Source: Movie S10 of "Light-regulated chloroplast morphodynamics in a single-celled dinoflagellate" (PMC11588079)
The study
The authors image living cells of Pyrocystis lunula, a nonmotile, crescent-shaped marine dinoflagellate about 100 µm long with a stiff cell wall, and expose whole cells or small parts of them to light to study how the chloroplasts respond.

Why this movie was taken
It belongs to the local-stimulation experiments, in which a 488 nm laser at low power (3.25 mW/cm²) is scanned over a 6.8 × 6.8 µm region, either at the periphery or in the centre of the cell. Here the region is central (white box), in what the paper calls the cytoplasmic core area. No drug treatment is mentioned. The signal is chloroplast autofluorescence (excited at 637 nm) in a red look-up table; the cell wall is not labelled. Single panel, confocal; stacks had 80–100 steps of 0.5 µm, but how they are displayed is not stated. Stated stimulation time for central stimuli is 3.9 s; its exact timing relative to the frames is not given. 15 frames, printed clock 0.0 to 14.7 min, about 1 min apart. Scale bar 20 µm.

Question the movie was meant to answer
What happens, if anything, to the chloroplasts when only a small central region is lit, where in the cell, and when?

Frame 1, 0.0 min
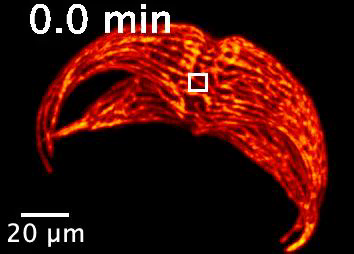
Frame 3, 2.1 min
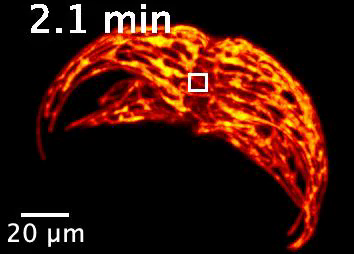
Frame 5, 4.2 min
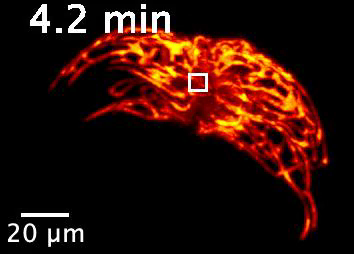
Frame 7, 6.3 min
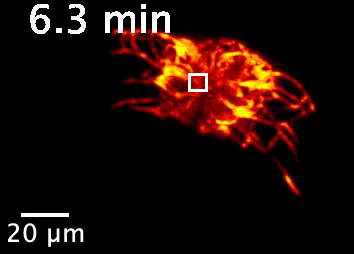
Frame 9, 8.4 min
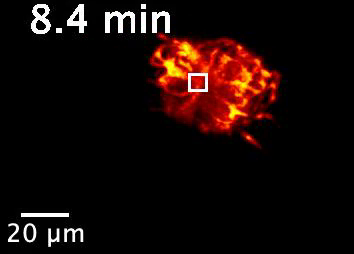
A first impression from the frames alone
Network shortens several-fold lengthwise with no lateral bulging. Frames: the plastids withdraw from an arc spanning both horns to a mass about 42 µm long, while its width at the cell middle stays near 40 µm and spans about the same convex-to-concave distance as at the start. A simple gel compressed along one axis should widen. Inference: the reticulate mesh folds and opens internally, giving an effective Poisson ratio near zero, or the stiff wall limits widening and material goes into depth. Geometry could be what makes such fast, large retraction possible in a rigid cell.

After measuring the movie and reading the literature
Chloroplast net shortens without widening, as already reported
When the middle of this crescent-shaped alga is lit, its chloroplast net pulls in about four-fold along the cell without bulging sideways, a behaviour the source paper itself describes, models and attributes to a foldable, auxetic-like mesh.

Three tests needed for a mechanical claim could not be run: thickness in depth, force, and wall plus plastid imaging in this cell. What follows concerns the outline in the image plane only.

Pyrocystis lunula is a rigid crescent. After its centre is lit, the chloroplast net withdraws from both horns into a rounded mass. Does the mass bulge sideways? In this movie it does not. The arc holding 96% of the signal falls from 155 to 37 µm by 12.6 min, about 4.2-fold, while the waist goes from 38.4 to 33.3 µm. Thresholds tied to each frame's brightness agree: about 44 to 38 µm. The method detects an artificial 5% bulge, and artificial dimming does not remove that much width. Stricter edge definitions give much stronger narrowing, 43.1 to 28.5 µm at half-maximum, so the amount of narrowing is uncertain; the lack of widening is not.

Across 6 of 6 strongly retracting cells or arms, no waist widened by more than about 7%. The direction of the small change varies: S10 and S5 narrow, S4 widens by 4-7%, and S8 and two brightfield cells hold. A general sideways contraction is therefore not supported. The dense brightfield core does grow in some cells, which I read as filling of the core, not bulging of the outline.

Folding strands and closing holes are visible. I infer that an open mesh is pulled in lengthwise and folds into its own gaps. The waist is almost full from the start, so the wall may account for part of the constant width; S8's far side, which retracts little, has the same constant width. A Poisson ratio cannot be derived from an actively pulled structure.

None of this is new. The authors contrast the net with a solid of positive Poisson ratio and say buckling allows 'unidirectional contraction' with ν ≲ 0. They find node speed proportional to distance, as in one-dimensional contraction. Their supplement bases its model on 'negligible expansion or contraction in perpendicular directions', and Fig. 4 plots area loss for this central-light experiment. The nearest other paper opened concerns buckling fibre networks, a passive engineering analogue. What is left is only the width-against-length numbers. The useful next step is width and depth strain from the deposited 3D stacks.

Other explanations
(1) Wall-limited width: the waist is nearly full at the start, so it cannot widen. For: S8's far side, which retracts little, keeps the same width, and S1 centre and right are constant. Against as the whole story: S10 and S5 narrow, and in S1 right one brightfield profile has a clear strip of about 5-8 µm on the concave side that stays unfilled; tilt could explain that strip. About 45% as a contributor, 15% as the whole. (2) Thickening in depth: untested; about 20% as a contributor. (3) Strands sliding independently on fixed tracks: trajectories follow the initial strands, but the authors find topology conserved. About 25%, compatible with the best explanation. (4) Dimming or threshold artefact: not the cause of 'no bulge', as the stretch and dimming controls show.

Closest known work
PMC11588079 (opened; the source): same observation and same argument. Differs only in citing Movies S4-S6 rather than S10, and in giving no width-versus-length numbers. Left as new: only those numbers. PMC6961253 (opened in passages): random networks of slender buckling fibres can be strongly auxetic; same kind of mechanism, but man-made, passive, under tension and out of plane. PMC8791937 (search abstract only, not opened): hyper-auxetic polymer networks, a physical analogue. Five searches found no other openly licensed paper on width or strain of the Pyrocystis network.

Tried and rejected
High fixed threshold (120, 36.0 to 23.9 µm) and half-maximum width (43.1 to 28.5 µm): both give strong narrowing, but follow where the bright part lies rather than the outline. Width 15-25 µm from the waist: falls because the round mass no longer reaches there. Volume from integrated brightness: display type unstated and signal falls 6-7-fold. S7 as a separate repeat: same data as S4. Dense-core measures in S1 at absorption 0.55 went the other way or were erratic: left 19.4 to 26.6, centre 33.9 to 35.8, right 40.0 to 27.9 µm; at a fixed grey level the S1-right dark core's long axis grew 31.9 to about 39 µm and its convex edge briefly reached the wall (frames 40-60). These report darkening of the core rather than the plastid outline, which the 0.4 level followed. Absorption 0.2 in S1 includes the wall line.

